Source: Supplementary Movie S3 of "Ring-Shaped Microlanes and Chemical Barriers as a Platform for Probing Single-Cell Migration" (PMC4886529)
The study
The authors confine single cells to ring-shaped lanes coated with fibronectin, surrounded by a cell-repelling PEG coating, and track the nuclei to measure how cells move. In some rings the lane is interrupted by a PEG-coated gap that serves as a chemical barrier.

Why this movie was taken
It is an example of one untreated MDA-MB-436 cell (human breast cancer line) on a ring with a 13 µm wide PEG barrier. Phase contrast is shown in grey; the nucleus, stained with Hoechst 33342, is blue. The white outline appears to mark the edge of the fibronectin lane, with the barrier as the break at the upper left. The lane is 20 µm wide with a mean radius of 50 µm. Images were taken every 10 min with a 10x objective; the printed clock runs from 00:00 to 24:50 h. The length of the white scale bar is not stated.

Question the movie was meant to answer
How does the cell move along the lane, and what do its shape and direction of movement do when it meets the barrier?

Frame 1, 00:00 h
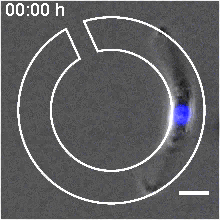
The system is one MDA-MB-436 breast cancer cell, a mesenchymal-like, motile line, held on a curved fibronectin track. Integrins grip the fibronectin, while PEG gives them almost nothing to bind, so the cell can effectively move only clockwise or counterclockwise. In cells of this kind, Rac- and Arp2/3-driven actin polymerization pushes a thin lamellipodium forward, adhesions anchor it, and actomyosin contraction pulls the nucleus and rear along. Persistent movement requires one end to dominate. The 13 µm PEG gap tests what happens when the leading end loses its adhesive footing: the cell might stall, repolarize and reverse, or reach across to the fibronectin beyond.

At the start the cell is well spread and stretched along the lane, covering roughly a third of the ring, about 100 µm judging from the lane's stated size. The Hoechst-stained nucleus lies near the middle of the cell, beside the inner lane edge, where the bright phase halo suggests the cell body is thickest. Both arms thin out into faint, broadened ends, probably lamellipodia, so neither end is clearly the front, and a single frame cannot give a direction. The counterclockwise end is nearer the barrier but still some 40 µm short of it, so the cell is probably not yet sensing the gap.

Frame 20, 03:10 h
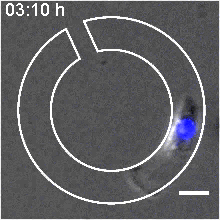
The cell has now run into the barrier once, failed to cross it and reversed. It first broke its symmetry: the clockwise arm retracted, and once that rear let go, between 00:30 and 01:00, the nucleus moved nearly 30 µm counterclockwise behind a front already close to the gap. The front touches the lane end at about 01:10 and fills it by 01:20 without bridging the PEG. The body keeps arriving until 01:50, and the cell shortens to roughly 55 µm, probably because its rear kept contracting while the front had no new fibronectin to grip.

Repolarization follows about 50 minutes after contact. By 02:00 the former rear has sent out a ragged new protrusion, and by 02:10 it is a broad, thin lamellipodium, while the nucleus has barely turned back, so protrusion precedes cell-body transport. The barrier-side end then detaches and the nucleus travels clockwise at about 60 µm/h, passing its starting position by 03:10. In the related MDA-MB-231 line on short lanes, front activity is likewise quenched soon after PEG contact while the rear keeps moving [PMC7153896]. Rac-driven actin assembly probably faded at the blocked front, letting the opposite end win. A spontaneous reversal remains possible from this single encounter.

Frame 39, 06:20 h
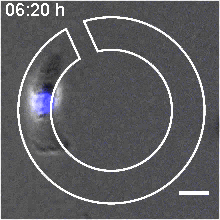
The cell has run most of the ring clockwise, met the barrier from its other side, and reversed again. Until 04:40 it holds one stable polarity: a broad lamellipodium leads, the nucleus follows behind it near a tapered rear, and the nucleus covers about 110 µm in 90 minutes, roughly 75 µm/h. Such persistence suggests that front protrusion and rear contraction stay coupled while fresh fibronectin is available.

The front touches the lane end at about 05:00 and fills it by 05:10. Small tips reach a few micrometres over the PEG at 05:10 and 05:50 but are not kept, so the front probably probes the gap and finds no adhesive hold. The nucleus slows to about 15-20 µm/h, and the cell shortens to roughly 50 µm with a brighter halo, so it is probably thickening as the rear catches up. By 06:00 the former rear has spread a lamellipodium, again 50-60 minutes after contact. By 06:20 its edge is 35-40 µm ahead of the nucleus, the barrier-side end has pulled back, and the nucleus has returned about 14 µm counterclockwise. This second reversal, at the opposite edge, makes a barrier-induced response more likely than chance; fading Rac activity at the blocked front remains a guess.

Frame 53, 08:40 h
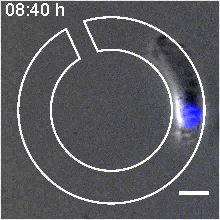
The reversed cell has repolarized fully and is running counterclockwise across open fibronectin, its third long directed run. Polarity builds in steps. The new lamellipodium advances first, lengthening its lead over the nucleus from about 36 to 55-60 µm by 07:30, while the trailing arm, still stretched back toward the barrier at 06:20, shortens. The nucleus accelerates from about 40 µm/h to 75-90 µm/h. Slow early transport with a long tail suggests that old adhesions were still holding the rear; their release, helped by actomyosin contraction, probably lets the body catch up.

From 07:30 the nucleus, at about 80 µm/h, moves slightly faster than the front, at about 70 µm/h, so the cell shortens only from about 85 to 75 µm: rear retraction and protrusion stay nearly balanced. The nucleus covers half the ring over the whole interval, about 160 µm, without pausing, supporting the view that persistence continues while fibronectin lies ahead. By 08:40 the front is still about 40 µm from the barrier, so no new encounter has begun. The nucleus's apparent shift from inner to outer edge may partly reflect outline misalignment.

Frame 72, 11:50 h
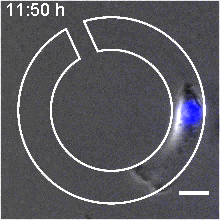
The cell has met the barrier a third time and reversed again, at the same lane edge as in the first encounter. Its counterclockwise front touches the lane end at about 09:10 and fills it by 09:20 without bridging the PEG. The rear closes up until the cell is only about 50 µm long, and the nucleus slows from about 75 µm/h to a near standstill.

Repolarization begins while the nucleus is parked, about an hour after contact. At 10:10 the former rear pushes out a ragged protrusion. By 10:20 it is a broad lamellipodium about 37 µm ahead of the nucleus, and by 10:50 about 58 µm, stretching the cell to roughly 95 µm with its old front still near the gap. That end then retracts about 40 µm in 30 minutes, and the nucleus moves off clockwise at 55-60 µm/h. Probably the new front builds tension until the old adhesions yield.

The nucleus is now back at its 08:40 position, but with opposite polarity. Other cells of this line in the study do turn around on open lane, so spontaneous reversal is possible. Still, three reversals in three encounters, with none on open fibronectin, make coincidence an unlikely explanation here.

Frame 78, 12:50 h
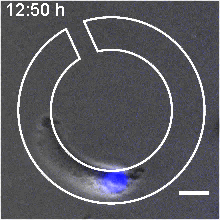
The cell is in its fourth long run, travelling clockwise over open fibronectin with a single stable polarity. A broad lamellipodium spans most of the lane ahead of the nucleus, while a short, tapered rear follows about 20 µm behind it. The front advances about 90 µm this hour and the nucleus about 75 µm, so the cell lengthens from roughly 75-80 to 95 µm.

Most of that stretch comes early. The nucleus starts at about 55 µm/h and speeds up to about 90 µm/h, after which it keeps pace with the front. The fading halo beside the nucleus suggests that the cell body flattens as it spreads. Because the rear never lags into a long tail, its adhesions are probably turning over as fast as Arp2/3-driven protrusion builds new ones ahead, with myosin contraction carrying the nucleus forward.

The front is still about 60 µm short of the barrier's other edge, so this run again shows persistence while adhesive lane lies ahead.

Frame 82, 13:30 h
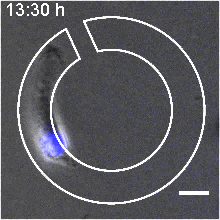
The cell continues its clockwise run as a steady glide, with protrusion, nuclear transport and rear release nearly in step. The front and rear each advance about 50 µm in 40 minutes, so the cell stays about 90 µm long, with its tapered rear still roughly 20 µm behind the nucleus. The nucleus covers a similar distance, speeding up from about 65 to 90 µm/h. Such stable geometry suggests that adhesions are released behind about as fast as new ones form ahead, probably with myosin contraction keeping the body moving.

The leading lamellipodium keeps a dark edge across most of the lane, probably a ruffling, actin-rich margin. The phase halo beside the nucleus brightens again, so the cell body has probably thickened at the rear, and the flattening suggested earlier was brief at most.

By 13:30 the front is only about 10 µm from the PEG but has neither slowed nor shortened. The cell therefore shows no sign of sensing the gap from a distance, which fits a response that needs contact.

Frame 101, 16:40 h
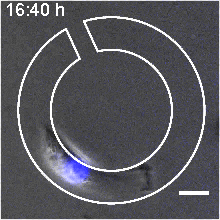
The cell has met the barrier a fourth time and reversed again, now twice at each edge. Its clockwise front reaches the lane end at about 13:40; by 13:50 its tip extends some 5 µm over the PEG but gains no lasting hold. The rear catches up, shortening the cell to about 55 µm by 14:30, while the nucleus slows and then parks.

The first attempt to repolarize fails. A patch appears beyond the former rear at 14:40 and becomes a broad lamellipodium by 14:50, its tip about 50 µm beyond the nucleus at 15:00. By 15:10 it has thinned to a narrow strand along the inner lane edge, and by 15:20 the leading margin lies about 10 µm farther back. The old front still reaches the lane end, so neither end has won. Probably the new protrusion had not yet formed adhesions strong enough to hold.

A second lamellipodium then spreads and advances at about 70 µm/h, while the nucleus follows counterclockwise. Only after 15:40 does the barrier-side end retract, 30-35 µm by 16:10; the nucleus then reaches about 60 µm/h. The front was already advancing before the old end let go, which favours a stronger front pulling old adhesions loose, probably with actomyosin tension, over release freeing the front.

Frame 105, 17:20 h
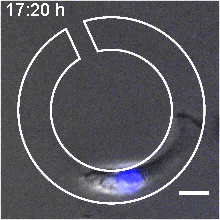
The cell has settled its tug-of-war and is now in its fifth long run, counterclockwise over open fibronectin. The front advances fairly steadily, about 50 µm in 40 minutes (roughly 75 µm/h), while the body catches up in speed. The nucleus moves at about 45 µm/h until 17:00, so the front's lead grows from about 50 to 60 µm, then at about 70 µm/h, and the lead stops growing.

The trailing end withdraws about 25 µm in the first 20 minutes, before the nucleus speeds up. That order fits residual rear adhesions acting as a brake until they yield, probably to actomyosin tension, although stronger pulling from the front could contribute. The leading edge, short and ragged at 17:00, spans most of the lane by 17:20, probably as actin assembly extends across the whole margin.

The cell is about 95 µm long, with the barrier's other edge a similar distance ahead, so this run again shows persistence without barrier contact.

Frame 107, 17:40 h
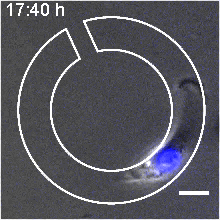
The cell continues its fifth run, but the body now moves faster than the front. The lamellipodium holds a near-constant 65-70 µm/h counterclockwise, while the nucleus keeps pace for ten minutes and then surges to roughly 110 µm/h. The tapered rear advances by nearly the same amount as the nucleus, staying about 35 µm behind it, so the nucleus's distance to the front shrinks from about 60 to 53 µm and the cell shortens from about 95 to 87 µm.

Because the front does not accelerate, the surge probably reflects stored tension released as rear adhesions give way, with actomyosin contraction drawing the body forward. A brief burst of contraction without adhesion loss could look similar.

The leading edge is kinked at 17:30 and smoothly arched by 17:40, probably through uneven actin-driven ruffling. The front is still about 75 µm from the barrier, so contact cannot explain this shortening, unlike the compaction seen at the lane ends.

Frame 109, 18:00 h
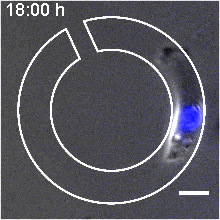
The cell is still running counterclockwise, and its body and rear are now catching up with the front. The nucleus holds about 90 µm/h across both ten-minute steps, and the rear keeps up, while the lamellipodium advances at only about 55-70 µm/h. The cell therefore shortens from about 88 to 76 µm, and the nucleus-to-front distance drops from about 54 to 45 µm.

Body transport has now outpaced protrusion for half an hour, so the single brief contraction suggested earlier looks less likely. Continued adhesion release under actomyosin tension fits better. The rear, tapered at 17:40, is blunt by 18:00, and its inner side runs nearly straight away from the lane edge, as a contractile margin might. Granules just behind the nucleus, probably vesicles or other organelles, travel with it, so the whole cell body is being carried.

The leading edge changes from an arch to a denser, uneven patch, probably ruffling. With about 50 µm of fibronectin ahead, this shortening is still independent of barrier contact.

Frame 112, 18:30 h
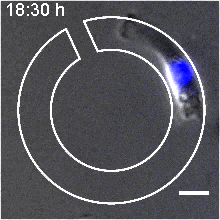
The cell has finished its catch-up and returned to a balanced counterclockwise glide. Front, nucleus and rear each advance about 30 µm in 30 minutes (roughly 60 µm/h), so the cell stays near 78 µm long, with its nucleus 45-50 µm behind the front. The nucleus has slowed from about 90 µm/h to the front's pace, as expected if the stored tension has been spent and protrusion again limits the speed. Rear adhesions are probably now being released about as fast as new ones form ahead.

The dense frontal patch has become a thin, dark rim across the outer part of the lane, probably as the ruffle resolved into a more even actin-rich margin. The blunt, granule-filled rear follows as a unit without drawing out a long tail, so its detachment remains efficient.

The front is now about 20 µm from the PEG and shows no sustained slowing. The nuclear slowdown began farther away and left cell length unchanged, so it does not suggest that the cell senses the barrier.

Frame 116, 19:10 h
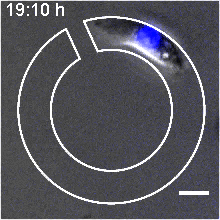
The cell has met the barrier a fifth time. Its front is blocked while the body keeps arriving, so it is compacting but has not yet reversed. The counterclockwise lamellipodium holds about 55 µm/h until it fills the lane end at 18:50, then gains no ground on the PEG. That unslowed approach again argues for sensing by contact.

The rear lags first: it holds its place until 18:40 while the front advances, stretching the cell from about 77 to 87 µm. It then lets go and follows at 60-75 µm/h, probably as adhesions yield to actomyosin tension. The nucleus speeds up to about 65 µm/h after the front has stopped, so body transport does not need continuing frontal advance. By 19:10 the nucleus has slowed to about 40 µm/h, and the cell is only about 60 µm long.

The rear margin has become diffuse, with a faint zone beyond it. This could be an early clockwise protrusion or just phase halo, so repolarization remains unproven.

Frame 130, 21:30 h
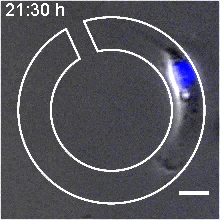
The cell has reversed at the barrier for the fifth time and begun its sixth run. The compaction first continues: by 19:30 the rear has withdrawn about another 10 µm, so the faint zone noted there at 19:10 was not an established new front. The nucleus then almost parks, about 20 µm from the PEG.

Around 20:00 ragged protrusions appear at the former rear. By 20:20 one narrow arm along the outer lane leads the nucleus by about 57 µm, its small tip later widening. Probably several actin-driven protrusions competed before one secured adhesion.

The front then advances at 30-50 µm/h, but the nucleus manages only 15-30 µm/h while the barrier-side end thins and retracts. From 21:10 nucleus and tail surge together at about 75 µm/h and the cell shortens from 90 to 80 µm, again consistent with adhesion release under actomyosin tension.

The granules that trailed the nucleus now precede it, so the cell swaps front and rear without turning its body around.

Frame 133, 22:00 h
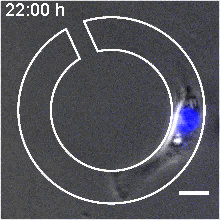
The cell is in the open phase of its sixth run, travelling clockwise with one stable polarity, and its front is again outpacing its body. The lamellipodium advances about 38 µm at a nearly constant 65-80 µm/h, but the nucleus covers only about 29 µm, so its distance to the front grows from about 64 to 72 µm and the cell lengthens from about 80 to 92 µm.

Body transport is uneven. Until 21:40 the dark tail barely shifts and the nucleus slows to about 55 µm/h; by 21:50 the tail has pulled in about 14 µm and the nucleus has reached about 75 µm/h, before slowing again. That coupling, under a steady front, again suggests that rear adhesions restrain the body until they yield, probably to actomyosin tension. The tail ends up frayed, with fine strands behind the nucleus that may be retraction fibres or membrane folds.

The leading edge, a small curved patch at 21:40, spans most of the lane by 22:00, with roughly 130 µm of fibronectin still ahead.

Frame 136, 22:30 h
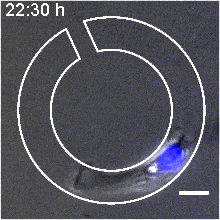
The cell's sixth run has gone from stretching to a body-led catch-up, still clockwise under one polarity. The nucleus speeds up from about 45 to 65 µm/h and the tapered tail from about 40 to roughly 75 µm/h. The front averages only about 50 µm/h, so its lead stops growing and ends near 68 µm, and the cell shortens slightly, from about 92 to 86 µm. Tail and nucleus accelerate together, which again fits rear adhesions yielding to actomyosin tension; stronger contraction alone could look similar.

Protrusion is less regular. At 22:10 the visible leading tip is narrow, near the outer lane edge, and has gained only about 6 µm. It then advances about 12 µm, and by 22:30 a dark transverse ridge, probably an actin ruffle, crosses much of the lane. Adhesion has probably shifted between parts of the margin without disturbing overall polarity.

With about 105 µm of fibronectin ahead, the barrier cannot explain this fluctuation.

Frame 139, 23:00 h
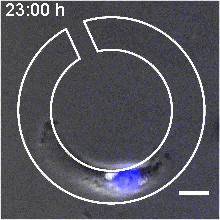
The cell has repeated its stretch-and-release cycle in one half hour, still clockwise under one polarity. Until 22:40 front, nucleus and tail advance together. Over the next ten minutes the front runs fastest, near 95 µm/h, while the main tail strands barely shift and the nucleus slows from about 60 to 40 µm/h, so its distance to the front grows from about 70 to 79 µm. The strands then pull in by roughly 13 µm and the nucleus surges to about 90 µm/h, shortening that lead to about 74 µm.

Because the body slowed while the front sped up, a held rear explains the lag better than weak protrusion; the surge probably reflects adhesions yielding to actomyosin tension. A small dark spot left behind the strands could be a thin tether or shed membrane.

The leading edge changes from a ridge to a spike near the inner edge, then a patchy band, probably as ruffles shift. About 70 µm of fibronectin remains ahead, so the cycle does not depend on barrier contact.

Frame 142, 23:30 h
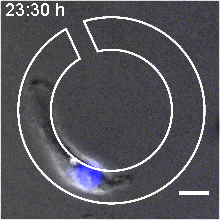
The cell's sixth run has settled back from stretch-and-release into a balanced clockwise glide. Front and nucleus each advance close to 30 µm in 30 minutes (roughly 60 µm/h) and the tail about as far, so the long, stretched shape is held with the front nearly 80 µm ahead. The nucleus is quickest in the first ten minutes, then moves at about 45-55 µm/h without stalling, so rear adhesions are probably now yielding continuously rather than in jumps.

The dark spot behind the tail strands moves forward with them, so it was more likely a tethered tail tip than shed membrane.

Ahead of the nucleus, the thicker body follows the inner side of the bend with a nearly straight outer flank, as expected if actomyosin tension pulls it taut. The patchy leading margin becomes a smooth arched rim by 23:30, probably as actin assembly evens out. About 35 µm of fibronectin remains, and the front has not slowed.

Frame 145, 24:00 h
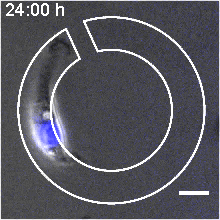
The cell is ending its sixth run with a body-led catch-up, and its front has almost reached the PEG. For the first ten minutes the lamellipodium gains about 13 µm and the nucleus slightly less, keeping an 80 µm lead. The front then slows to about 40 µm/h, while the nucleus speeds from about 70 to 90-100 µm/h. The lead drops to about 63 µm and the cell shortens from roughly 110 to 93 µm.

The tail strands have followed by about 45 µm, so rear adhesions are probably yielding readily to actomyosin tension. The inner flank draws straight across the bend, apparently past the lane edge, as a taut contractile margin might, though outline misalignment could exaggerate this. The brighter halo beside the nucleus suggests a thickening body.

The leading edge narrows, then re-forms as a curved ruffle about 5 µm from the gap. Its slowing began some 20 µm away, but similar dips occurred far from the barrier, so it is weak evidence of sensing. No reversal has begun.

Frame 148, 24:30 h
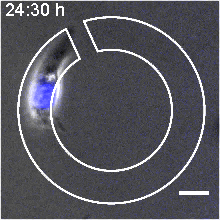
The cell has met the barrier for the sixth time, the third from this edge, and is compacting there without having reversed. Its clockwise front reaches the lane end by 24:10. By 24:20 a small, dark, hooked protrusion at the outer corner appears to extend about 5 µm over the PEG, then is less distinct by 24:30. This is probably an actin-driven ruffle that found no adhesive hold, although outline misalignment could exaggerate its reach. The cell does not bridge the gap.

The body keeps arriving. The nucleus advances nearly 30 µm, easing from about 60 to 50-55 µm/h after its earlier surge, and the tail strands keep pace. The cell therefore shortens from about 93 to 70 µm, and the nucleus-to-front distance falls to about 42 µm. As at 18:50, body transport outlasts frontal advance, which fits continuing actomyosin contraction and rear release. The rear shows only trailing strands and no new lamellipodium, so polarity remains clockwise.

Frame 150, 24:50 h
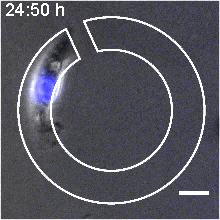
The cell is probably starting to repolarize at its sixth barrier encounter, but the movie ends before it reverses. The clockwise front still fills the lane end and gains no lasting ground on the PEG. Body transport has nearly stopped: the nucleus creeps only about 4 µm clockwise in 20 minutes, against 50-60 µm/h before.

The rear is now the changing end. At 24:40 a small dark patch appears beyond the tail strands near the outer lane edge. By 24:50 it is gone, and other ragged patches reach about 10 µm past the 24:30 rear margin, lengthening the cell from about 70 to 80 µm. These are probably actin-driven protrusions competing for a foothold, as around 20:00, although loosened tail membrane could look similar.

As before, polarity seems to change before the body moves back. Across the movie, the cell completes five reversals in six encounters, all at the barrier, and never crosses it. This strongly supports contact-triggered repolarization; fading Rac activity remains an untested cause.

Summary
A single MDA-MB-436 cell shuttles along the fibronectin lane by keeping one end in front. A broad lamellipodium, probably driven by Rac and Arp2/3, leads, while the nucleus and tapered rear follow, probably drawn by actomyosin contraction as old adhesions release. The nucleus typically moves at 45-90 µm/h on open lane.

The cell starts at 00:00 with no clear front, then moves counterclockwise and reaches the PEG at about 01:10. It meets the barrier again at about 05:00, 09:10, 13:40, 18:50 and 24:10, alternating edges. Each time the front stalls, the body keeps arriving and the cell compacts. In the first five encounters the former rear then spreads a new lamellipodium, the barrier-side end lets go, and the nucleus moves back. In the fourth, the first new lamellipodium collapses at 15:10-15:20 and a second one succeeds. The cell swaps front and rear without turning around: granules that trail the nucleus at 18:00 precede it on the next run. The movie ends at 24:50 with possible new protrusions at the rear, but no sixth reversal.

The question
On open lane the cell moves persistently, usually about 75-110 µm long, with a broad front and narrower rear (12:50, 22:30). At the barrier it shortens, to about 50-60 µm in most encounters, then stretches toward the open lane and reverses. Small tips reach about 5 µm over the PEG (13:50, 24:20) but do not last. It never crosses: there are five reversals in six encounters and none on open lane. The front usually arrives without slowing, which suggests sensing by contact. The same sequence of front arrest, compaction and delayed repolarization occurs in MDA-MB-231 cells at lane ends [PMC7153896].

The movie answers the question clearly for this cell; 09:10-11:50 and 13:40-16:40 show the full sequence, while 24:50 shows only its possible start. It answers only partly in general. In the study's other movies, another MDA-MB-436 cell crosses a 13 µm gap twice, and cells of this line also rest and reverse on open lane. So the gap neither always blocks nor is needed for a reversal, and nothing here reports Rac or myosin.

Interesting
1. The body advances in stretch-and-release cycles on open lane. At 22:40-23:00 the tail stays put, the lead grows, then tail and nucleus surge. Rear adhesions may act as a yielding brake. I am moderately sure. Imaging paxillin with traction forces, and lowering myosin activity, would test this.

2. Turning around tends to take longer in later encounters. The nucleus stays within 55 µm of the lane end for about 70, 90, 120, 110 and 150 minutes in turn, against an average near 100 minutes in MDA-MB-231 cells, measured with the same distance [PMC7153896]. The first new protrusion comes about 50 minutes after contact at 01:10 and about 70 minutes after 18:50, so much of the extra time is slow handover. Cell state or light damage could cause this, or it may be chance. My confidence is low, with five events. Many cells imaged at several light doses, with a Rac biosensor, would help.

3. The nucleus looks larger later on the same stretch of lane (roughly 11 by 14 µm at 00:00, 15 by 19 µm at 18:00), and the cell never divides. This could reflect cell-cycle growth or flattening. I am fairly unsure, because focus and the phase halo affect apparent size, and in the uninterrupted-ring movie nuclear area rises and falls as the cell rests and runs. A FUCCI reporter with confocal nuclear volumes would separate these.

